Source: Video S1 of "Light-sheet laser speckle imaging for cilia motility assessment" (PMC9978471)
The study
The authors build an inverted, label-free light-sheet laser speckle microscope and test it on motile cilia of human nasal epithelial cells, grown from stem/progenitor cells of healthy donors at an air-liquid interface and imaged in medium at 22 °C.

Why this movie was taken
It shows the scalar velocity map stack of what appears to be the unstimulated sample. Raw speckle images (405 nm oblique light sheet, 60×/1.0 NA objective, 3000 frames per second for 2 s) were converted pixel by pixel to speed by temporal autocorrelation in a moving window of typically 20 frames. Colour is local speed in mm/s (apparently blue low, red high); it does not show direction, and no cell structure is labelled. Single panel, field about 28.6 × 43.1 µm; individual cilia are not resolved. The paper's analysis used 600 maps over 2 s (about 3.3 ms apart); the file has about 399 distinct frames, so its exact time span and interval are unsure. No clock or scale bar is visible in the frames provided.

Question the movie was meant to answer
How is the local speed of the cilia distributed over the field, and how does it change over time?

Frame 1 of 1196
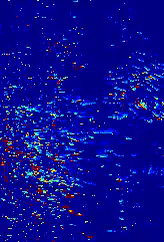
Human nasal airway epithelium clears mucus with multiciliated cells, each carrying roughly a couple of hundred motile cilia among secretory and other non-ciliated neighbours. In each cilium, ATP-driven dynein arms slide the outer microtubule doublets of a 9+2 axoneme, and structural links turn that sliding into bending. A fast effective stroke pushes fluid, then a slower, more curled recovery stroke returns the cilium. Here, apparently unstimulated cells at 22 °C, cooler than the body, probably beat at several cycles per second. The experiment asks how fast the cilia move at each place and instant. Each speed comes from about 7 ms of speckle fluctuation, a small part of one beat, so stroke phase should matter.

The epithelium is already active, but unevenly. Motion is concentrated in one broad patch and a smaller separate one, each around 10–20 µm across, plausibly the ciliary carpets of one or a few cells. Within them, fast spots sit beside slow ones, consistent with cilia at different stroke phases, although isolated fast pixels may be estimation noise. The quiet ground between could be non-ciliated surface, cilia momentarily slow between strokes, or cilia outside the light sheet; one frame cannot distinguish these.

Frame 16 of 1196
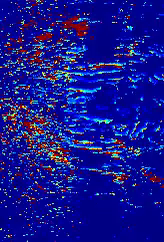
Cilia swing from a slow phase into a fast one, probably part of an effective stroke. At about 3.3 ms per map, this interval spans about 25 ms, a fraction of a beat at several cycles per second. Speed builds across the large patch, and its upper part gains a compact, very fast cluster. The ground between the patches, mostly quiet before, fills with parallel fast streaks. Some are about 5 µm long, close to the 6–7 µm of a human airway cilium, so they could be moving shafts, small bundles or paths swept within one window. From map to map the streaks step about 0.5 µm toward the patch's upper end, roughly 0.16 mm/s, which favours shafts sweeping broadside across the gap.

The gap is therefore probably swept ground, whether or not cilia are rooted in it, though cilia may also have swung into the light sheet. Activity is not simultaneous: the large patch's lower end is already slowing while its top still gains speed, and in the smaller patch the upper part speeds up before the lower. Neighbouring cilia are probably phase-shifted, possibly through fluid coupling, but this stretch is too short to establish a metachronal wave.

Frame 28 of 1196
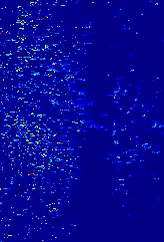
The fast phase ends, and cilia across most of the field slow together within about 20 ms at 3.3 ms per map. The last streaks in the gap are still stepping toward the upper end, so the likeliest reading is that many cilia are finishing the same stroke and nearing reversal, where shaft speed drops. Cilia leaving the light sheet would look similar.

The middle ground quietens early: most streaks vanish first, a few lower ones linger, and then only faint traces remain. The very fast upper cluster shrinks and then disperses. The large patch holds moderate, scattered speeds longest, especially in its lower-middle part, probably because overlapping cilia there are at mixed phases, with some noise.

The brief streaks support passing cilia rather than steady flow. The shared rise and fall suggests neighbours are loosely synchronised with modest lags, though sample vibration or a flow pulse could contribute.

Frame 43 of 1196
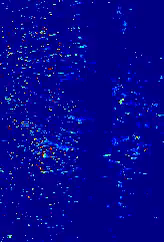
The cilia pass through a turning point. Over about 25 ms the speed of both patches sinks to its lowest level yet, and the middle ground stays almost empty. That fits shafts that swept through the gap earlier and have not yet returned, with the patches marking where cilia remain in the light sheet.

The most consistent activity is a fast cluster in the large patch's lower-middle part. It shifts about 5 µm toward the patch's lower end, probably because neighbouring cilia reach their fast phase in turn or because one bundle sweeps across; this is too brief to call a metachronal wave. In the last map the smaller patch shows compact clusters of moderate speed, but the large patch strengthens in that same map. One shared flicker is too little to show that the smaller patch's cilia are starting a new phase of their own.

Speeds in both patches dip, rise and dip again within a few maps, too fast for whole beats. Estimation noise or vibration probably contributes to these small shared changes, which are far weaker than the surge before them.

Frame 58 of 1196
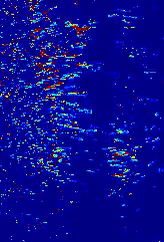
Cilia in the large patch enter a second fast phase. Speed first dips, then jumps across the whole patch between neighbouring maps, so vibration or noise may contribute to the onset. The activity then persists and becomes organised, which noise would not readily explain. This time the patch's upper part leads: a compact fast cluster forms in the upper-middle part and spreads toward the gap, while the lower end quietens, the reverse of the first surge's order. Along that margin, parallel streaks about 3–5 µm long lengthen and fan slightly into the gap, probably shafts or bundles anchored in the patch and sweeping outward.

Within the smaller patch, the lower part develops a stack of fast streaks while its middle changes little, so phase varies even within one patch.

About 75 ms have passed since the first surge peaked, and speed is still rising. If the two surges are opposite strokes of one cycle, a beat would last at least 150 ms, or at most 6–7 Hz, plausible at 22 °C. The reversed order makes opposite strokes a reasonable guess, but this much cannot confirm it.

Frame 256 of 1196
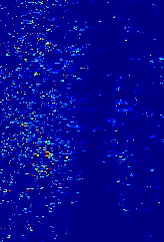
The cilia keep beating: over roughly 330 ms at 3.3 ms per map, the field reaches four surge peaks about 95 ms apart and quiets again without sustained decline. The present low speed is therefore probably a turning point between strokes.

The surges alternate in direction. In the first and third, streaks in the gap step toward the large patch's lower end; in the second and fourth they step about 0.5 µm per map toward its upper end, as in the opening surge, and fill the gap more strongly. Shafts sweeping there and back explain this better than flow or one wave travelling one way. Each surge is then probably a single stroke, and a full beat takes about 190 ms, near 5 Hz.

In the latest surge, speed starts from a near-standstill shared by both patches and builds over about 45 ms. It rises first in the lower large patch, then in the gap, then in the compact upper cluster, and falls back within about 25 ms. At the peak, bowed streaks up to about 7 µm long, close to a cilium's length, nearly bridge the gap. The gap is thus probably swept repeatedly by shafts rooted beside it, then emptied as they leave.

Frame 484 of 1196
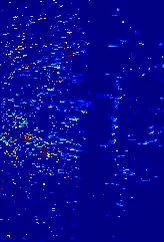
The cilia are still beating steadily, with no sign of fatigue over about 380 ms; both patches are slowing again toward a turning point.

Two kinds of fast phase keep alternating, two of each. In the weaker kind, the large patch's upper end speeds up first, streaks step toward its lower end, and the gap is less than half as active. In the stronger kind, cilia speed up from the large patch's lower part while the smaller patch begins to move. Streaks then bridge the gap, stepping toward the upper end, and the upper cluster peaks last before most of the field slows within roughly 10–15 ms. An effective stroke is extended and fast, whereas a recovery stroke swings back close to the cell surface (PMC7312665), so the stronger surges are probably effective strokes and the weaker ones recovery. The light sheet may cut the two strokes differently, so this remains tentative. The roughly 95 ms spacing means a beat of about 190 ms, near 5 Hz, against 8–25 Hz for airway cilia at 37 °C (PMC7312665).

The lower-to-upper order belongs to one stroke only and reverses in the other. A metachronal wave of fixed direction would normally give both strokes the same order, so it does not explain this lag by itself.

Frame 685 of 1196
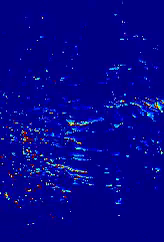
The epithelium keeps beating at undiminished vigour over roughly 335 ms and three further surges, so difference from the previous moment reflects stroke phase. Cilia are restarting locally: shafts or small bundles fan from the large patch's lower margin into the gap and begin to step toward the upper end, and a compact fast group appears in the smaller patch, while the large patch's upper part is slow. This is how the stronger, probably effective strokes begin.

The latest surge was of the opposite kind. The large patch's top sped up first, then the fast zone shifted toward its upper-middle as the top quietened, and streaks in the gap stepped toward the lower end. It follows a surge that started low and swept toward the upper end, so the order of recruitment still reverses with each stroke.

At the peak, streaks entered the gap from both margins, so cilia rooted on either side probably share that space. Both patches then slowed almost to standstill within about 30–50 ms. Such joint slowing suggests coupling, probably through fluid, although shared vibration or flow remains possible.

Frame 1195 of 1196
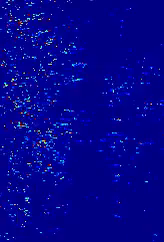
The cilia are still active at the end of the recording, roughly 850 ms and nine surges after the previous map, about four and a half beats at 5 Hz, but they are caught in a different phase. The two kinds of surge alternated throughout. The latest, of the stronger kind, peaked about 60 ms ago, with fewer streaks bridging the gap than usual for its kind, so the sweep varies somewhat from beat to beat. The field then fell almost to standstill.

The shafts or bundles that fanned from the large patch into the gap no longer show as fast streaks, and only faint, short traces remain there. In the last few maps scattered, mostly moderate speeds have returned through the large patch, including its upper part, which was slow before. The smaller patch has lost its compact fast group and is only weakly active.

This is most simply the lull between strokes, with cilia perhaps starting the weaker return; estimation noise probably adds isolated fast pixels. The patches therefore persist as the sites of ciliary activity, probably set by where cilia are anchored, while speed within them and across the gap changes with stroke phase.

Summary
Motile cilia on human nasal cells bend as axonemal dyneins slide their doublets, giving a fast effective stroke and a slower, curled recovery. Here the cilia beat throughout, mainly in two patches (probably the carpets of one or a few cells), and sweep the ground between them. They surge near frame 13, slow by frame 28 and are well into a second surge by frame 58. The movie holds 21 surges about 57 frames apart, without sustained decline. Its roughly 598 distinct maps match the paper's 600 over 2 s, so each map is about 3.3 ms and surges come every 95 ms. Shorter, stronger surges (about 33 ms at half height) alternate with longer, weaker ones (about 42 ms). In the gap, streaks step about 0.5 µm per map (0.16 mm/s) toward the large patch's upper end in every strong surge, and somewhat more slowly toward its lower end in every weak one. The surges are therefore probably opposite strokes, and one beat lasts about 190 ms, or 5.2 Hz, reasonable for 22 °C. Frames 256 and 1195 fall in lulls after strong surges, frame 484 late in one, frame 685 at the start of one.

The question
The movie answers it well in relative terms. Ciliary speed is very uneven: fast clusters and streaks a few micrometres long sit beside slow cilia within the two patches (frames 1, 58), while the gap is largely quiet between sweeps (frames 28, 1195). The patches persist, but speed within them rises and falls with stroke phase, and this rhythm lasts to the end. Absolute mapped speeds cannot be read without a visible scale, single cilia are not resolved, and direction comes only indirectly, from how streaks shift between maps. Isolated fast pixels may be noise, and the light sheet samples only part of each stroke.

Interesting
First, strong and weak surges, with opposite streak directions, alternate without exception through ten pairs, so the cilia probably retain a stable, asymmetric two-stroke beat. I am fairly sure of the back-and-forth sweep, and moderately sure that the strong surge is the effective stroke; cilia crossing the light sheet differently on each stroke could also make one look stronger. Tracking shafts in simultaneous high-speed phase-contrast imaging would test it.

Second, the two patches rise and fall almost together throughout (correlation 0.94), although parts of them lead or lag by a few maps. This could mean fluid coupling between cells. Alternating streak directions argue against a simple flow pulse, but shared vibration may contribute, especially to brief flickers, so confidence is moderate. Immobilised cilia or fixed beads would reveal vibration; changing medium viscosity should alter fluid coupling.

Third, the order of recruitment reverses with the stroke: the large patch's lower end leads its top by about 7–20 ms in every strong surge, and the top leads in every weak one. A metachronal wave of fixed direction would normally give both strokes the same order. Cilia at the two ends may instead pause for different times between strokes, or enter the light sheet at different points of the stroke. I am confident of the order, not of its cause; phase maps over a larger field, with single shafts tracked, would distinguish these.

